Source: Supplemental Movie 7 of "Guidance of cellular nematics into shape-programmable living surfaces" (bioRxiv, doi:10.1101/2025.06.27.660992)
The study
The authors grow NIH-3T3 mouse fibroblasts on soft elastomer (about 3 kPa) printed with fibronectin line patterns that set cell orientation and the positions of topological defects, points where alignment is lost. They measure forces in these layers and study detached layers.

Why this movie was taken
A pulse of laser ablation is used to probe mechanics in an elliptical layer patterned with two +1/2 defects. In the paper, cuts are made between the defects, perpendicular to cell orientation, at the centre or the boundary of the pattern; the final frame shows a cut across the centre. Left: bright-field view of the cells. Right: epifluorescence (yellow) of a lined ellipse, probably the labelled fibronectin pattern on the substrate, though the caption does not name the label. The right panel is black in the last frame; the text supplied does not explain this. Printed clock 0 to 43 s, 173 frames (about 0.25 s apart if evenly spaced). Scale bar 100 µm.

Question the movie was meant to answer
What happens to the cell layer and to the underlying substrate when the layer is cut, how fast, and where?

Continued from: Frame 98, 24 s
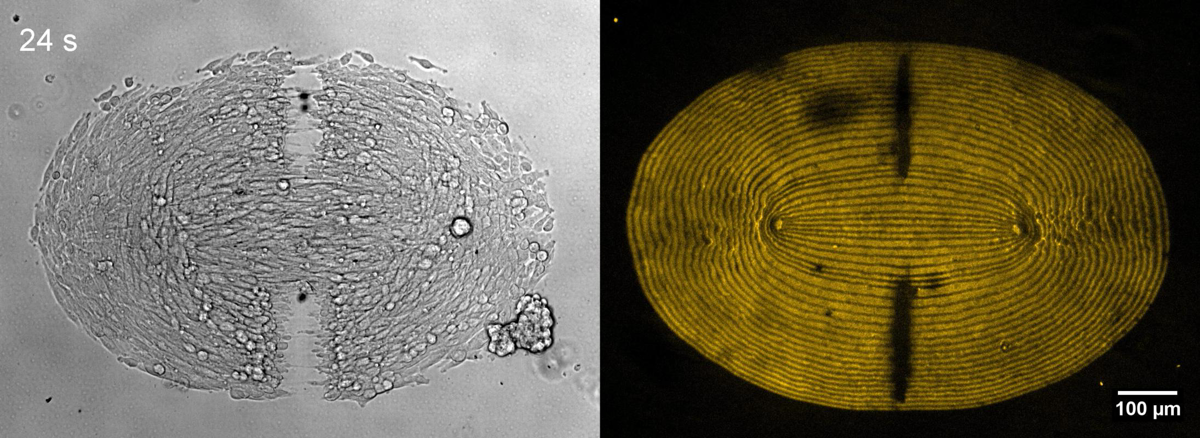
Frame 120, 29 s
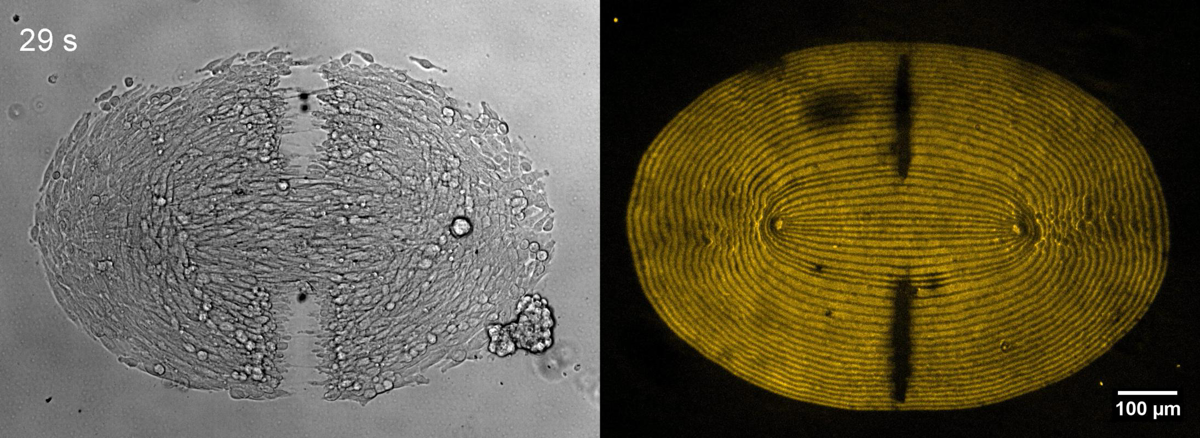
The second set of cut fibroblasts finishes most of its quick recoil and settles toward the state reached at the first cut. With the laser off, their gap widens only slightly over 5 s, from 60-70 to roughly 75 µm, and the cut edges become more ragged as individual cell ends draw back along their long axes. This slow creep fits stress fibres that have lost most of their stored tension and now pull against the remaining adhesions. The thin cell or remnant at the outer margin still spans the gap.

Aligned cells across the centre do not tear, the first gap holds at 80-90 µm, and cells around the left-hand defect stay in place. The substrate is at rest too, within about 0.2 µm over these 5 s, so the late creep is cells sliding over a stationary surface.

That resting state is a displaced one. With roughly two-thirds of the sheet's width cut, the elastomer beside each flank cut lies 10-12 µm outward of its starting place, yet the defect cores have parted by only about 3 µm each and the surface under the bridge has hardly moved. The bridge of aligned cells therefore probably holds the middle of the ellipse contracted; severing it would test this.

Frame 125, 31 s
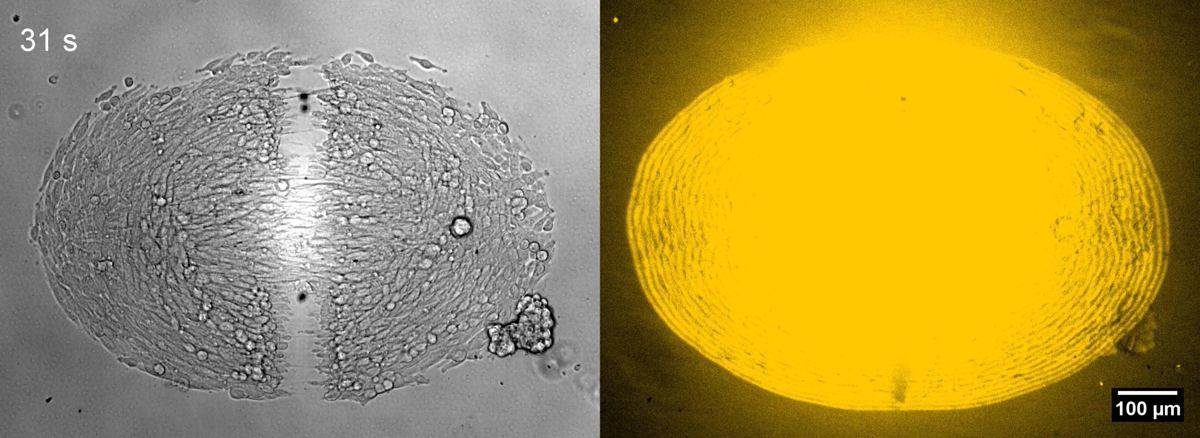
The laser now strikes the central bridge, the last broad band of aligned fibroblasts linking the two ends of the sheet, so the test proposed in the previous note has begun. Until the pulse starts at about 30 s, the bridge stays continuous, both flanking gaps hold their widths, and the presumed fibronectin lines, wavy regions and defects do not move. This gives a steady baseline for whatever follows.

By 31 s, intense light covers the bridge between the two earlier cuts. Cell edges can still be traced into its margins, and a rounded cell beside the strip keeps its place, but whether the stress fibres within have parted is unclear. Cells farther out and around both defects have not visibly recoiled. If the bridge was carrying much of the remaining tension, its cut ends should draw apart within seconds, as at the flanks. Glare hides the substrate between the defects, so its immediate response cannot be judged; the visible outermost lines show no clear shift.

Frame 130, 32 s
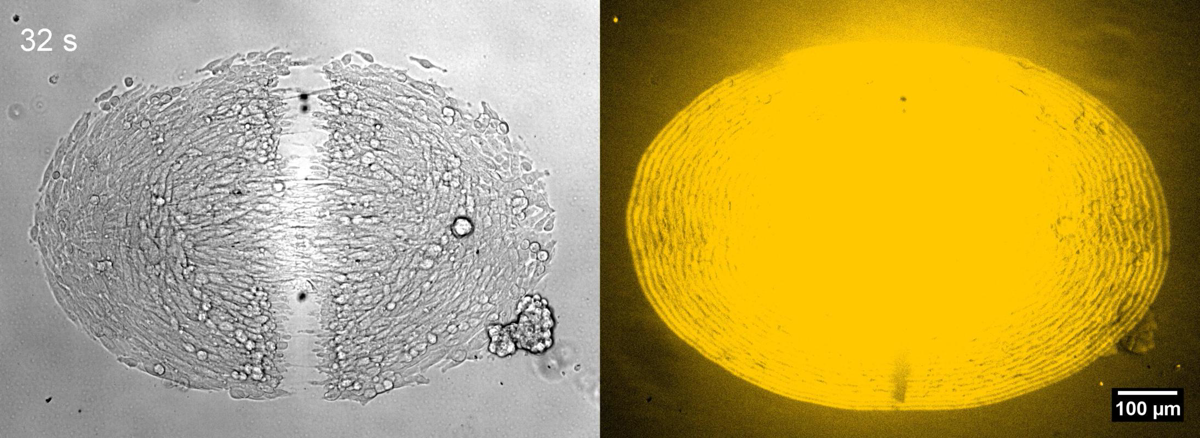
The fibroblasts of the central bridge are giving way, and the recoil already reaches far beyond the strip. As the bright-field glare eases, fine cell strands running along the alignment direction emerge across the struck zone, and no clear, continuous gap is open yet. Many cells are probably damaged or partly severed while some processes or stress fibre bundles still hold, as after the first pulse on the second cut.

The rounded cell beside the strip has drifted about 7 µm away from it in little more than a second, cells some 145 µm away have moved about 4 µm, and those at 255 µm, near the defects, 2-3 µm, on both sides and away from the cut. This is too fast for crawling, and its smooth fall with distance points to elastic release of a tense layer rather than local damage or swelling. The flanking gaps do not clearly widen.

The elastomer is moving as well. Through the glare, presumed fibronectin lines beyond the defects stay wavy but shift steadily outward, by about 1 µm some 350 µm from the cut and a little over half a micrometre near the rims. The bridge was thus holding substrate deformation as well as cell tension. The substrate under the bridge and around the defects remains hidden.

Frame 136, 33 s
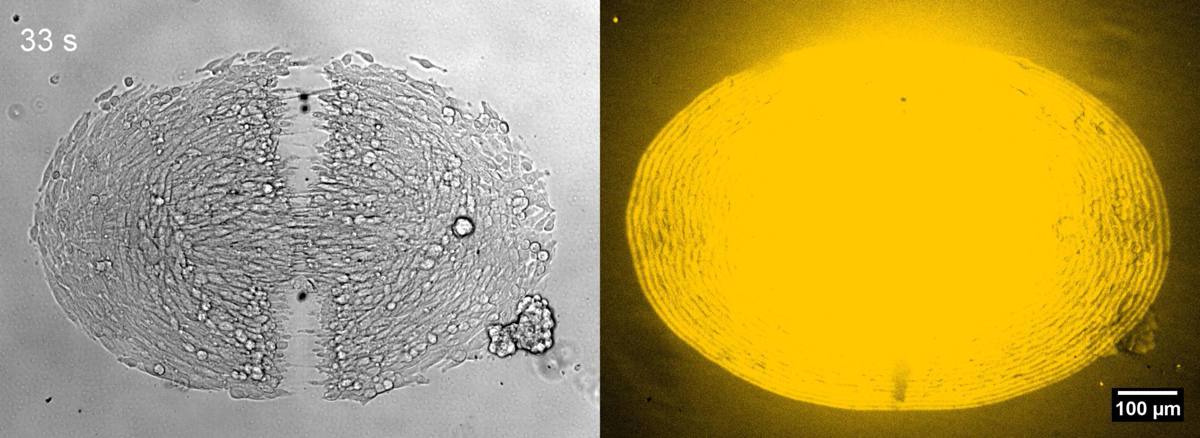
The test of the bridge is now readable: cutting into it has released the substrate. As the glare clears, the two defect cores have each moved outward by about 5 µm since before the pulse, the presumed fibronectin pattern 110 µm from the cut by 6-7 µm, the lines beyond the defects by 3-4 µm and the outer ends by about 1 µm, in opposite directions on the two sides. Most of this was complete when the glare lifted; the surface creeps less than 1 µm more over the next second. The aligned fibroblasts of the bridge had therefore been holding the elastomer contracted between the defects.

The layer is damaged but not fully parted. Fine strands, probably surviving processes or stress fibre bundles, still cross a paler zone about 20-30 µm wide. Cells 50 µm from it have nonetheless drawn back by 9-15 µm and those at 145 µm by about 7 µm, so the edges slip past the surface while distant cells move largely with it.

The lines are now interrupted almost continuously across the ellipse, by a track roughly 22 µm wide through the bridge. Some of that width comes from its two sides moving apart. The wavy regions keep their shape as they shift, so the waviness does not depend on tension along the bridge. Returning glare at 33 s suggests a second pulse is beginning.

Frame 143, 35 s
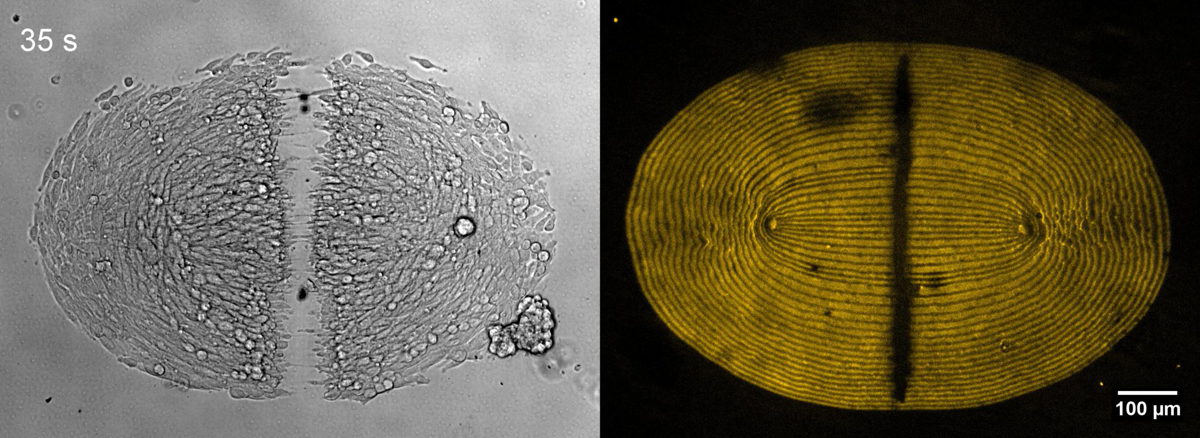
The central bridge of fibroblasts has now parted, and both the cells and the elastomer recoil again. The second pulse removes most of the strands, and a gap about 45 µm wide joins the two flanking gaps, leaving the sheet cut across nearly its whole width. Cells 50 µm from the strip have drawn back by about another 10-15 µm and those at 145 µm by 5-6 µm, and the cut edges look darker and more bunched, which suggests severed stress fibres shortening, although ablation under the glare also contributes. The large rounded cell near the right-hand defect, about 260 µm away, is carried some 2 µm outward. A thin cell or remnant still seems to link the outer margin of the second cut.

With the glare gone, each defect core has moved outward by a further 4 µm, the presumed fibronectin pattern 110 µm from the cut by 5 µm and the lines beyond the defects by 2-3 µm. The strands that survived the first pulse had therefore still been carrying about half of the load the bridge put on the substrate.

The track through the bridge widens from 22 to about 33 µm, matching the outward shift of its two sides, so the surface beneath the strip has been stretched or split apart rather than simply losing more label. The wavy regions persist in shape, so cells still adhering locally, or printing flaws, probably account for them.

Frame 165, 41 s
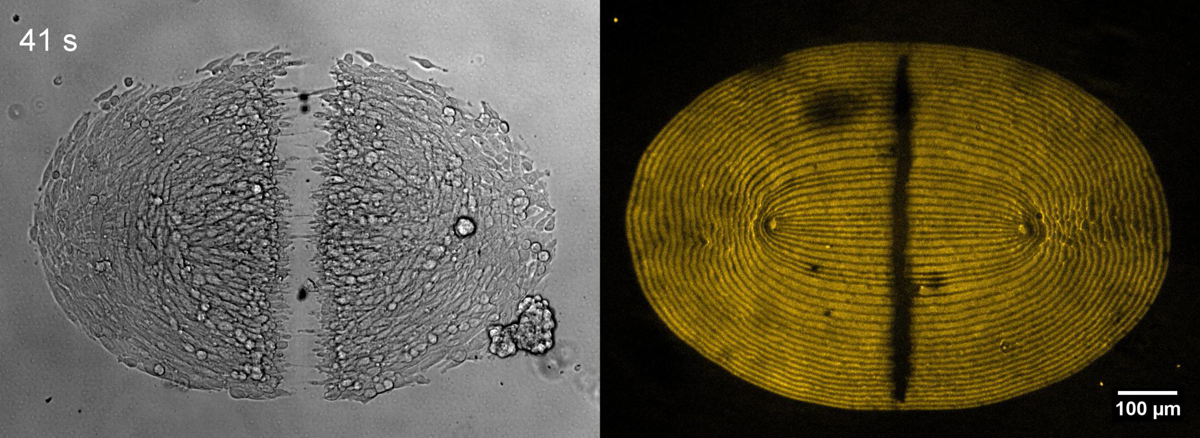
The cut ends of the central bridge are now recoiling under their own stored tension, with no further pulse to remove cell material. Their gap opens from about 45 to roughly 60-65 µm in 6 s, faster at first and then creeping, and it is approaching the width of the flanking gaps. A rounded cell a few tens of micrometres behind the left-hand edge is carried about 8 µm away from the cut, so the pull reaches beyond the severed cell tips. Severed stress fibres are probably shortening against drag and the remaining adhesions, as at the flanks. Cells near both defects move less than 1 µm, and fine threads, probably retraction fibres or remnants, remain on the bared floor.

The substrate has almost finished its own release. Over the same 6 s the presumed fibronectin pattern 110 µm from the cut moves outward by only about 1 µm and the defect cores by less than half of that, and the track stays about 33 µm wide. The two responses have separated in time: the elastomer sprang back with the pulses, while cells close to the cut go on slipping over a surface that is nearly at rest. The wavy regions keep their shape, so if cell forces maintain them, those forces act within each half.

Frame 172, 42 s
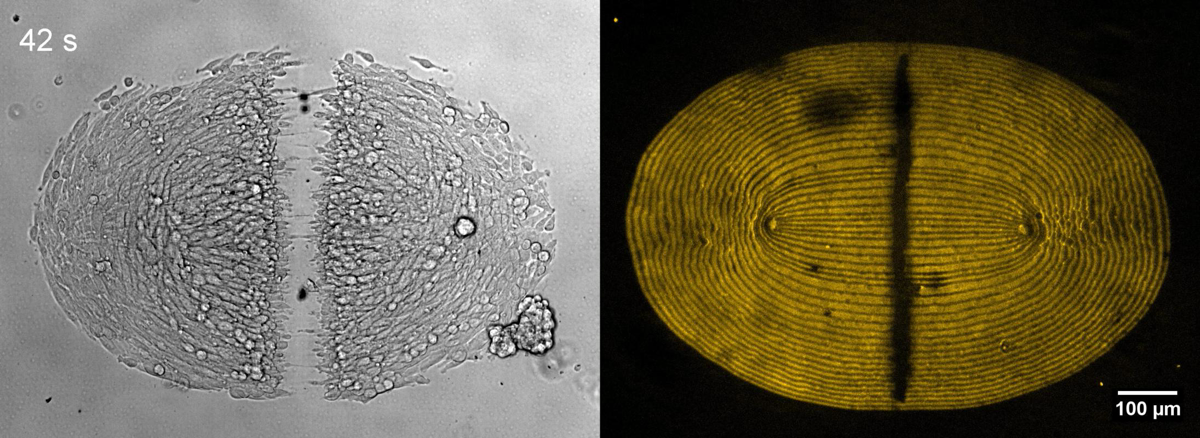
The severed layer is close to balance. Over nearly 2 s the central gap stays roughly 60-65 µm wide and the bunched cell ends keep their arrangement, but recoil has not quite stopped: cells about 50 µm from the cut still creep outward by 1-1.5 µm, those at 145 µm by about half a micrometre, and cells around the left-hand defect and outer margin do not move. Most of the quickly released elastic tension has probably gone, leaving severed stress fibres held by adhesions and drag.

The fine threads and the thin link at the outer margin of the second cut also persist, so the two halves may not be completely separated.

The substrate is at rest, within about 0.1 µm, some 7 s after the bridge parted. It has settled in a new position: the defect cores lie about 13 µm farther from the cut than in the intact layer, the presumed fibronectin pattern at the track's edges about 10-12 µm, and the outer ends 4-5 µm. No delayed release follows. Any force that cells still exert on the elastomer must now be balanced within each half, which could also sustain the unchanged waviness beyond the defects; printing flaws remain an alternative there.

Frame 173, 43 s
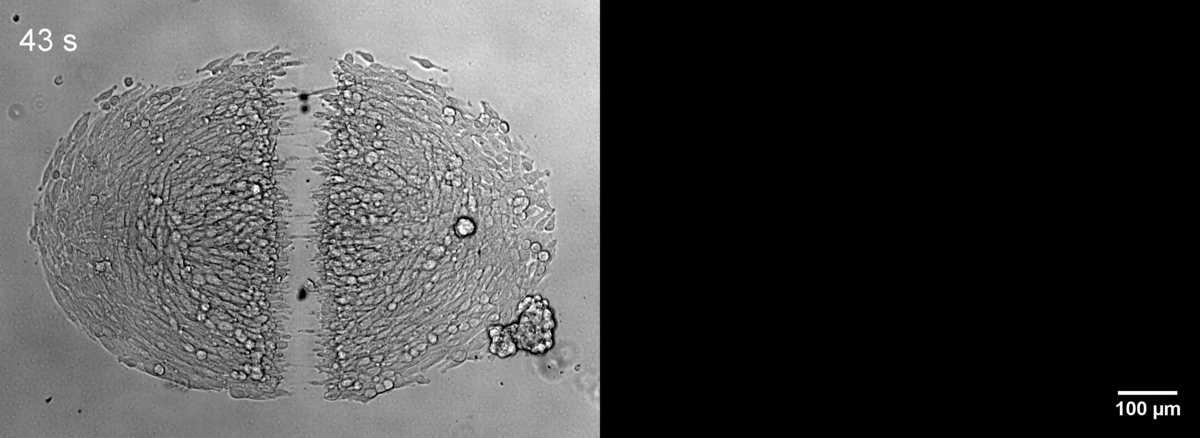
The severed fibroblasts hold their retracted positions in the last instant, so the layer remains near balance. Both cut edges stay bunched, with no clear change in the cell gap, and the rounded cells behind them do not move. Fine threads still reach into the gap, and a thin strand near one outer margin still appears to cross it. Crisper cell outlines probably reflect a contrast or focus change rather than renewed contraction.

The fluorescence signal is lost across the whole field at once, including areas far from the cut. The same single black frame occurred at 14 s, where one recording seemed to end, so this is probably missing acquisition at the end of a recording, not loss of fibronectin. Substrate motion cannot be judged here; the last readable view, at 42 s, showed it at rest.

Overall, cutting released tension within seconds along the cells' long axes, and the soft substrate recoiled with the layer: both defect cores ended about 13 µm farther out than they began. Far from the cut, cells and surface moved together; near it, cells went two to three times as far as the surface and so slipped over it. The waviness beyond the defects survived, probably because it depends on cells that still adhere there, though printing flaws could look similar.

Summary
Aligned NIH-3T3 fibroblasts pull along their long axes, presumably through stress fibres coupled across the sheet and anchored to the soft elastomer. The intact layer and substrate were still at 0-4 s. Paired pulses then cut one flank (about 4 and 7 s), the opposite flank (about 17 and 22 s) and the central bridge (about 30 and 33 s). First pulses on the second flank and bridge left strands; second pulses removed most of them.

Each cut made both cells and substrate spring away from it. Severed cells drew back and then slowed, opening gaps of about 80-90, 75 and 60-65 µm; single laser-cut stress fibres likewise retract toward a plateau (PMC4559901). The bridge did not tear before it was struck. The presumed fibronectin pattern moved outward by about 10-12 µm beside each flank cut. Cutting the bridge moved each defect core about 10 µm, for a total of 13 µm, so the defects ended roughly 26 µm farther apart. A black fluorescence frame and a jump in cell position at 14 s probably mark a join between two recordings, so part of the first gap's growth is untimed.

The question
Answered for the most part. *What and where:* cells recoil perpendicular to the cut, along their alignment. By 42 s cells 50 µm from the central cut had moved 30-40 µm, against 10-14 µm for the surface there. Toward and beyond the defects cells and surface travelled together, 13 µm at the cores, 11 µm beyond them and 4-5 µm at the outer ends. Flank cuts released mainly their own flank.

*How fast:* most substrate motion came during or just after each pulse, within 1-2 s, and was over within several seconds; cells near the cuts crept longer. The interrupted track reached about 33-38 µm. Across the bridge its growth from 22 to 33 µm matches the spreading of its sides, so the strip was stretched or split. Whether the laser slit the elastomer is unclear, glare hides the fastest motion close to the cut, and the black panel at 43 s gives no final substrate reading.

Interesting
1. *The substrate stores the layer's contraction.* The surface between the defects spread when cells above it were cut, as if aligned fibroblasts had held it compressed. The large rounded cell 260 µm away moved 12 µm, about as far as the surface near it, so it was carried rather than loose. High confidence in the motion, moderate in the cause, because a laser slit could add to it. Test: ablate a pattern after blebbistatin or without cells, and track beads in depth.

2. *Cells near the cut outrun the surface and keep moving after it stops.* Fast elastic release followed by slower slipping of adhesions would explain this. Moderate confidence; damaged cells may also shrink, and the bared threads could be retraction fibres or remnants. Test: image paxillin and membrane while cutting.

3. *Waviness beyond the defects outlasts the cuts.* Lines there shift outward but keep their shape. Cells running along those arcs, across the released direction, may still buckle the surface. High confidence that it persists, low in the cause; printing flaws would look similar. Test: image the pattern before seeding and after trypsin.

